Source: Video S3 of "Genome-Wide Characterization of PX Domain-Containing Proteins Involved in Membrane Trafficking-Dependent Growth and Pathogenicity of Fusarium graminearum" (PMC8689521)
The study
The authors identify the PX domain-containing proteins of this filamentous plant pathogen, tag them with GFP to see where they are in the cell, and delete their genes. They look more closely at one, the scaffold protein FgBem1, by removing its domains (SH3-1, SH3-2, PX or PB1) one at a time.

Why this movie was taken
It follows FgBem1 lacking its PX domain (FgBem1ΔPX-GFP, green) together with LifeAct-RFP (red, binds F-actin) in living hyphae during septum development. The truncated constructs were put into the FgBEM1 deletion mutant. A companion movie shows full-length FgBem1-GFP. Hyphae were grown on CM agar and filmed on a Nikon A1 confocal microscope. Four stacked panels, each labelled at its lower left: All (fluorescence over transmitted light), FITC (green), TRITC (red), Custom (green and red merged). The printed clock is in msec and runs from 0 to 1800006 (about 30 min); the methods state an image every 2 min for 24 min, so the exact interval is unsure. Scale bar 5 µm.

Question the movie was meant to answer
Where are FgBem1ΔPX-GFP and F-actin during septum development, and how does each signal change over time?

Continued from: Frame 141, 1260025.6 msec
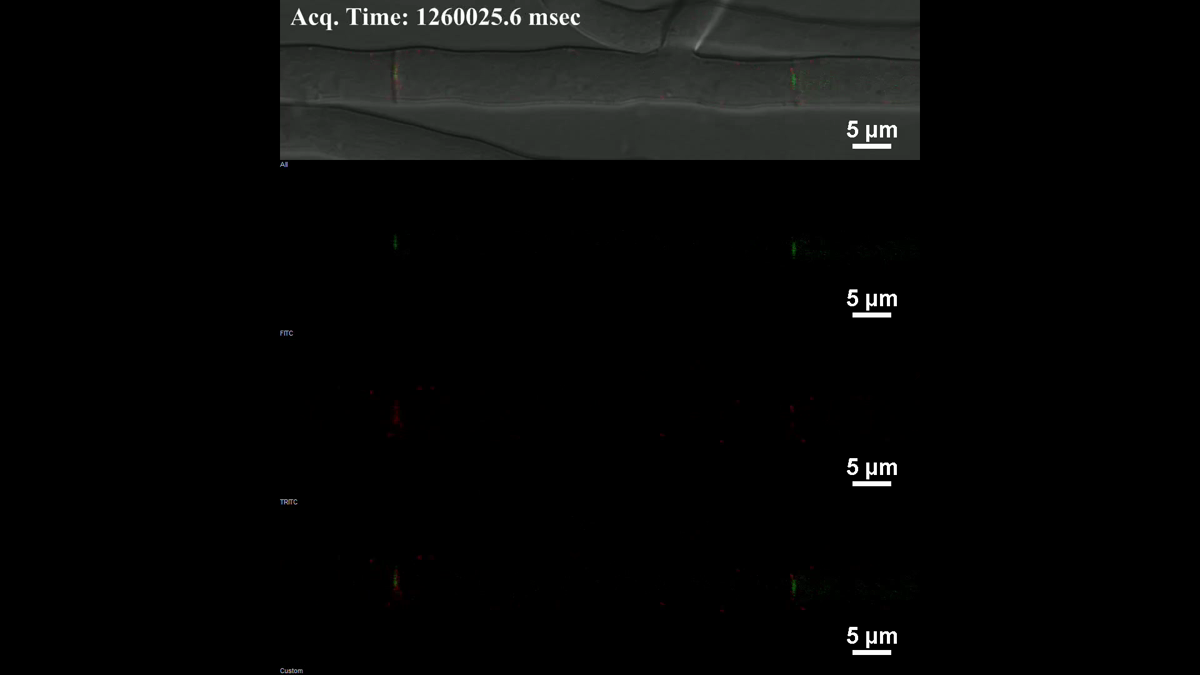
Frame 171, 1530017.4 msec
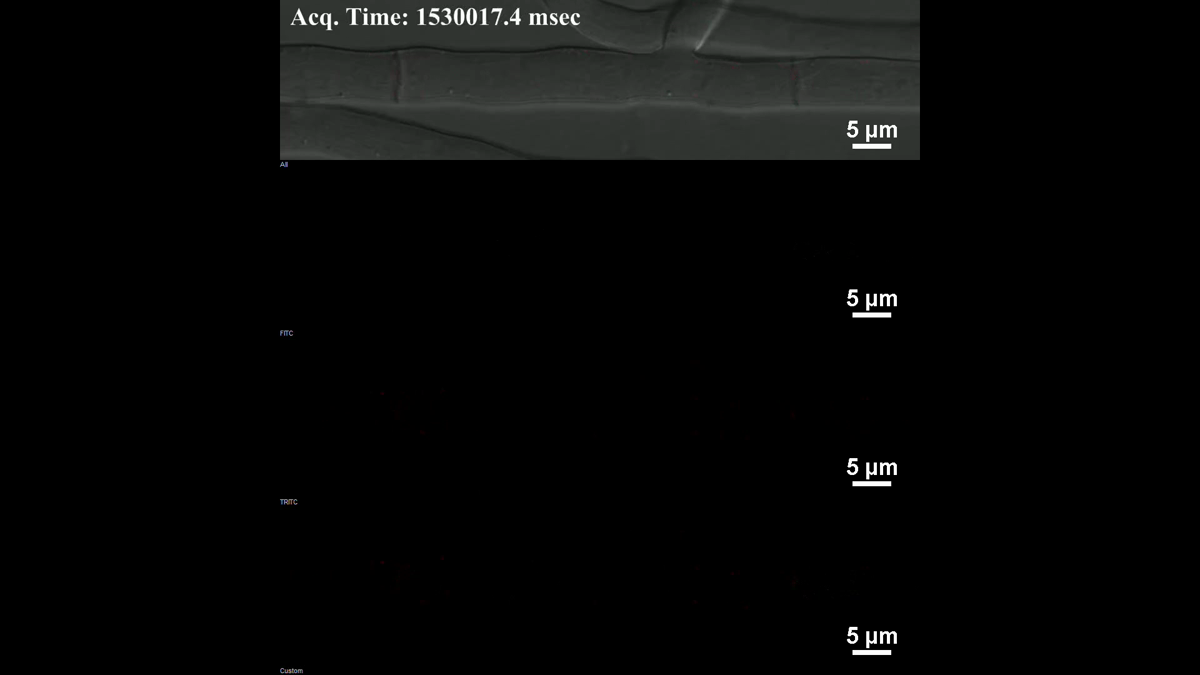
FgBem1ΔPX-GFP fades from both septa, ending the visible retention that outlasted most F-actin, and two cross-walls remain. The central lines lose more than half their signal within 90 s at both sites, leave only traces at both by about 1440 s, and are undetectable now. The scaffold might dissociate as septum building finishes. However, the left septum closed about 180 s later, yet both fade together along with cytoplasmic GFP, which points to a shared cause such as bleaching or focus drift. In the authors' companion film, full-length FgBem1 keeps a central line to the end at 24 min, more than 7 min after nearly all the ring actin has gone, while its cytoplasmic GFP holds steady. This fade is therefore poor evidence for timed release, although shorter retention without the PX domain cannot be ruled out.

F-actin no longer forms a septal bar. LifeAct drops at the left within the same 90 s, then recovers slightly as a few spots near the septum while GFP keeps fading, so focus alone does not easily explain the GFP loss. The left cross-wall spans the hypha and the right one is now visible too, so septation has completed at this resolution without FgBem1's PX domain. Cytoplasmic GFP is barely detectable beyond the right septum, so its step can no longer test compartment sealing.

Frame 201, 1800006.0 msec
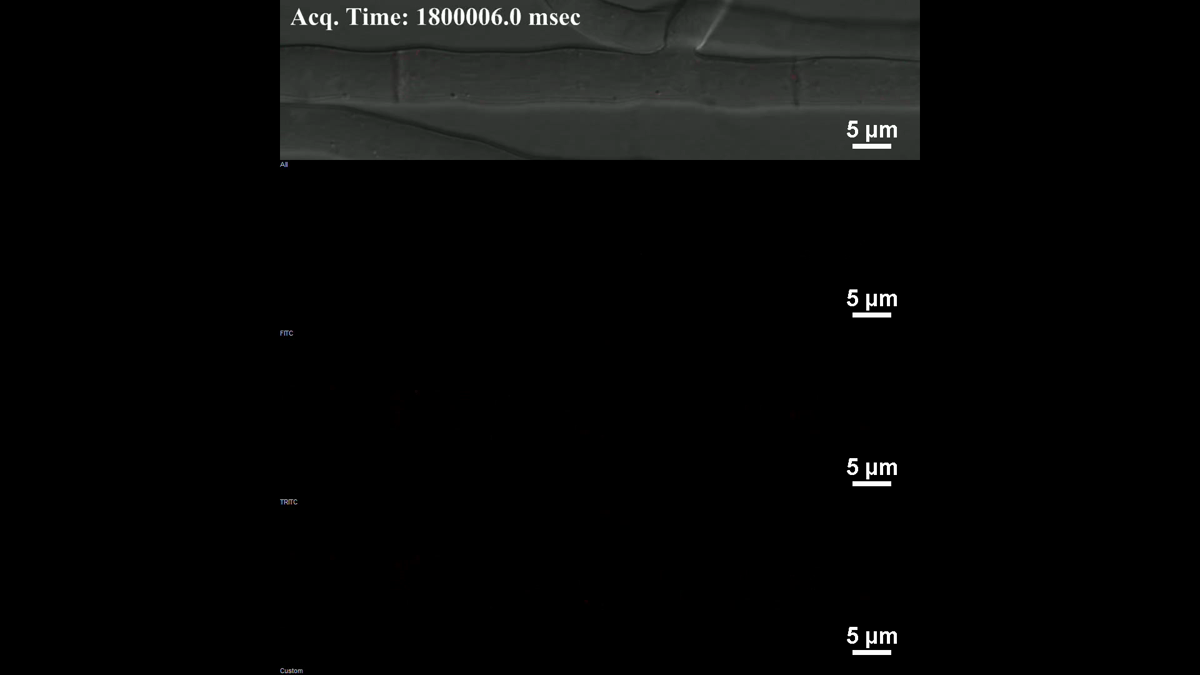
Both septa now persist as finished cross-walls without visible actin bars or FgBem1ΔPX-GFP. The walls span the hypha, and the right one is easier to see, though small focus changes could account for that. LifeAct leaves only a faint spot at the right septum and barely detectable signal near the left. An isolated cortical F-actin patch appears between the septa at 1620 s and is gone 90 s later, consistent with a short-lived endocytic patch. Small organelles still change position and the hypha keeps its shape, so cell death is an unlikely reason for the lost fluorescence.

FgBem1ΔPX shows no late return to the septa, but cytoplasmic GFP is also undetectable, so bleaching may hide any remaining scaffold. Overall, F-actin rings constrict and disassemble, while FgBem1ΔPX probably joins the closing edges, then occupies the central septum and outlasts most actin. The PX domain therefore appears dispensable for septation and for some septal recruitment; whether it increases recruitment requires comparison with full-length FgBem1.

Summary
A hypha builds cross-walls by tightening actomyosin rings while, as known in other fungi, wall synthases fill in behind them. Here two F-actin rings, about 50 µm apart, are already assembled at 0 s, while FgBem1ΔPX-GFP is cytoplasmic. The right ring begins closing by 90 s, with one marginal GFP point at its edge, and the left by 180 s, when faint points mark both rings. Actin also reaches back to the cortex along each ingrowth. At this resolution the right septum closes by 540 s and the left by 720 s. GFP points move inward and become a line over the central septum. Actin then disassembles at the same pace after each closure, mostly gone by 990 s at the right and 1170 s at the left, while GFP remains. GFP is undetectable at both by 1530 s, and two cross-walls remain at 1800 s. Actin rings therefore work without FgBem1's PX domain, and the truncated scaffold very probably still reaches the septum through other domains and partners.

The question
F-actin forms cortical rings (0 s), moves inward (from 90–180 s), becomes a bar across the septum (540–720 s) and disperses. FgBem1ΔPX-GFP starts cytoplasmic, appears weakly at the ring edges (from 90–180 s), forms a central line (540–720 s), outlasts most actin (990–1260 s) and disappears by 1530 s. The movie answers clearly for F-actin and, for FgBem1ΔPX, up to its final loss. Bleed-through is unlikely to be the main source even of the early points, because the bright left ring had no GFP at 0 s, and it cannot explain the line that persists as right-hand actin weakens at 810 and 990 s. In the companion film, full-length FgBem1 follows the same order: points at the ring edges by 3 min, then a central line that outlasts actin. Its ring also closes at a similar rate, from about 5.5 to 2 µm between actin peaks in 7.5 min, as the right ring does here. There, however, the line lasts to the end at 24 min with steady cytoplasmic GFP. The loss here, shared by cytoplasm and both septa, therefore probably reflects bleaching or focus at least in part. Whether removing PX weakens recruitment or shortens retention cannot be judged from one film of each.

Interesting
1. Closure time may combine onset and hyphal width. The left ring starts roughly 90 s after the right and has farther to go (about 6.4 against 5.4 µm at 0 s), while both narrow at roughly 0.4–0.5 µm/min; together these could account for the 180 s lag. Two rings make this tentative. Measuring many rings across hyphal widths, with and without FgBem1, would test it.

2. Cytoplasmic GFP steps at the right septum at 540 s, and later at the left, which could mean that septa restrict exchange soon after closing. Confidence is low: cytoplasm was already brighter beyond the right ring at 0 s, the step there vanishes and reverses by 900 s before returning, and bleaching intervenes. Photobleaching one compartment of free cytoplasmic GFP and watching recovery would test it; a Woronin body marker would show whether pores are plugged.

3. FgBem1ΔPX caps the neighbouring apex at 90 s, beside rather than on an F-actin spot. Full-length FgBem1 forms a similar cap in its own film, so PX-independent partners may recruit the truncated form there. Confidence is moderate for recruitment but low for actin independence, since this is one tip at one time point. Following many tips, adding latrunculin, and combining PX with SH3 or PB1 deletions would test both.

